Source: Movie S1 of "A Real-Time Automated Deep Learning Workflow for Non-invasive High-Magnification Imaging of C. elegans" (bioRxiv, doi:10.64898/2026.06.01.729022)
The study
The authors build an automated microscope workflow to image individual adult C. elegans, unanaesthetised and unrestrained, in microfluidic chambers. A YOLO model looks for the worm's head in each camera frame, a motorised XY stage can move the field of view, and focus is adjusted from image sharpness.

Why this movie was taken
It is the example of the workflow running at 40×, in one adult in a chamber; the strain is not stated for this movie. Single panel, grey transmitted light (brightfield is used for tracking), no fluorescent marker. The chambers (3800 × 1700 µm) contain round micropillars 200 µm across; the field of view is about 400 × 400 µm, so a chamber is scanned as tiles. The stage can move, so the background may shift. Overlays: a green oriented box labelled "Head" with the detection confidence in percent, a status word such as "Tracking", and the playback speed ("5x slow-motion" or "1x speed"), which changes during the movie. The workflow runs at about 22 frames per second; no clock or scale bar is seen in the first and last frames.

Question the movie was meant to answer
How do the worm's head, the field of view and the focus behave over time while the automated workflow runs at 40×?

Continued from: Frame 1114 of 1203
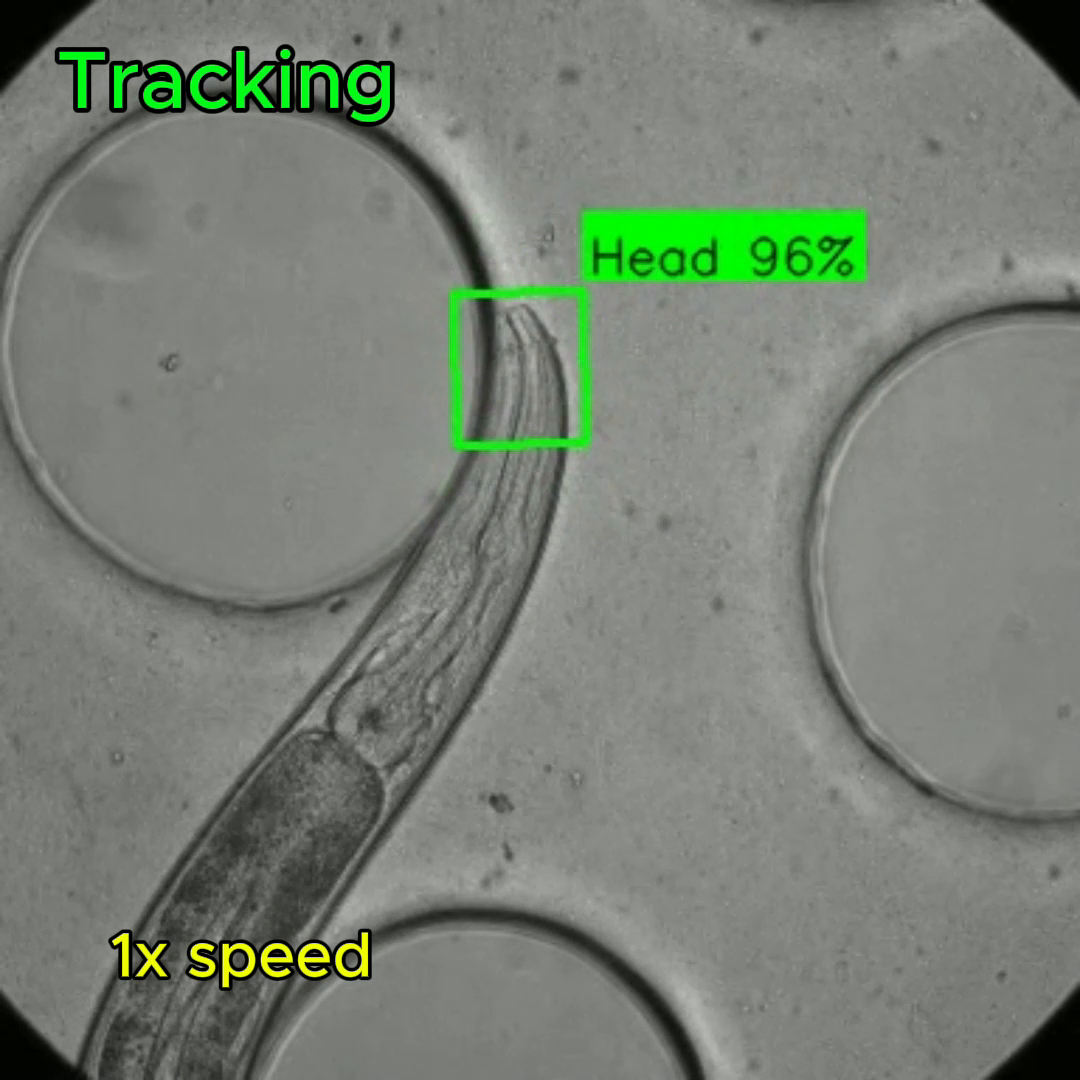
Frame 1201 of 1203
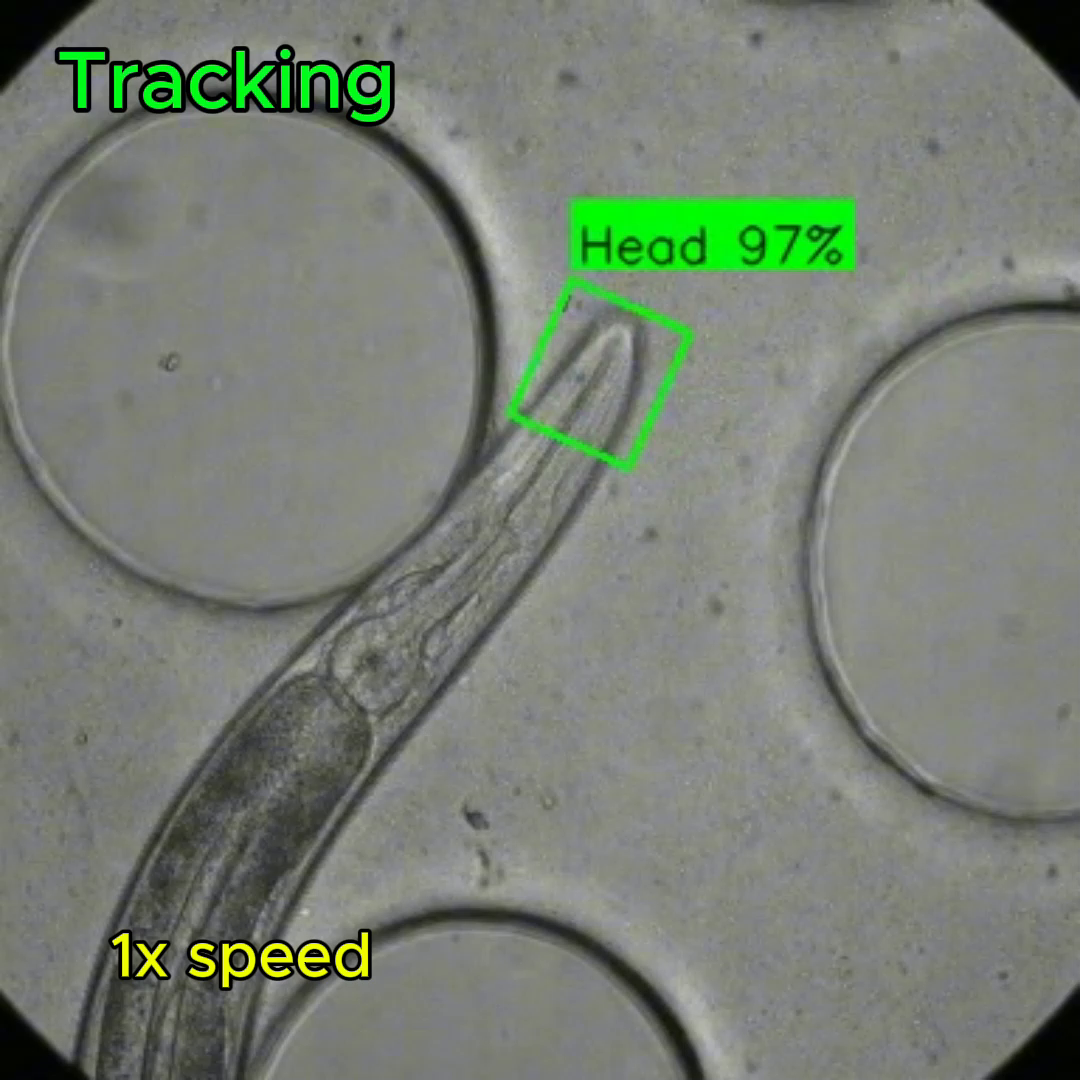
The worm returns to halting search, with wide head swings and little net progress. Its nose leaves the post for open fluid, moving about 110 µm, then returns to the rim and swings out a similar distance again, where it wavers before the end. Alternating drive to dorsal and ventral neck muscles probably makes these swings, with the post steadying the neck.

The intestine front slips back about 20 µm during the first swing, advances about 60 µm as the head bends back over the post, then slips back some 40 µm with the second swing, leaving almost no net gain along the body. Advance goes with curling and slip with swinging out, as in the earlier search between these posts, so the final slip needs no touch-triggered withdrawal even though it follows rim contact.

The dark spot at the tip reappears at the far point of the first swing and more faintly in the second, which fits the oblique-mouth reading. By the end the tip is blurred while the grinder stays distinct, so head tilt probably outruns a single focal plane. The stage holds still because the head remains within view, with detection at 94-97%. Pumping is never resolved.

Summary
*C. elegans* moves by alternating dorsal and ventral muscle contractions that bend a body stiffened by pressure and cuticle; here the posts probably serve as supports and pivots. The movie shows no clock, so times are frame numbers. In the slow-motion part each camera image is held for about 7.5 frames; if images were taken at about 22 per second, the 1x frames 538-1201 span only about 20 s.

In frames 1-163 the stage scanned tiles and met a mid-body packed with probable embryos, then a thin pointed tail, as well as laid eggs: a gravid hermaphrodite. The head was found by frame 178. Through frame 478 the worm mainly swept its head, then began sliding forward. It reversed about 120 µm by frame 538, then backed up, bent and ran about 200 µm by 622. Halting, rocking progress followed to 712, then about 260 µm of withdrawal by 823 and renewed searching by 880. A second back-up, bend and run ended at 1021 in a C-shaped wrap, which unwound into an S by 1114. The worm finished by sweeping its head with almost no net progress.

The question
The movie answers clearly for head and field, and mostly for focus. After scanning, the worm's head stayed in view and detected at 94-97% through sweeps, reversals and gap changes, although very brief losses between the views examined remain possible. The field moved in steps: the stage held still while the head swept near the centre, and usually jumped once the head was about 115-150 µm off centre, leaving it some 15-80 µm from centre. A fast run needed five jumps (538-622), a final bout of sweeping none (1042-1201).

Focus was set mainly once. From about 262 to 484 the pillar rims changed stepwise and then returned to their starting look, as expected if the lens was stepped through depth. At 487 focus settled on worm tissue, with pharynx, grinder and gut lumen sharp and rims softer. After that the rims of each pillar looked steady, so no large refocusing is evident, and later blurring of the nose (for example 1201) is probably the worm's own tilt.

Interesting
First, contact with a post did not have one outcome: the worm advanced with its nose at a rim (by 1021 and 1114) but resumed retreating after contact by 823. In searching bouts (712, 1201) slips instead went with outward head swings, so some apparent withdrawals may be part of the bending cycle. In other work, turning suppresses touch-evoked reversals [PMC10617738], so head-bend phase might gate the response here. Confidence is low, because contact force is unseen. Scoring contacts by bend phase against spontaneous reversals, in wild-type and nose-touch-defective *osm-9* worms, would test this.

Second, both back-up, bend and run sequences (622, 1021) carried the worm into a new gap, so short reversals may help it leave a blocked path. The longest withdrawal (823) did not do so directly: the worm crossed to the post it had just left, then withdrew again by 880. With so few cases the function is uncertain. Comparing exit rates with and without pillars, and imaging calcium in AVA and AVB, would help.

Third, the nose blurred while the neck or grinder stayed sharp and the pillar rims kept their look, and a dark spot, probably the mouth seen obliquely, recurred on outward swings. The head may search in depth as well as sideways. Confidence is moderate; rapid focal stacks would test it.

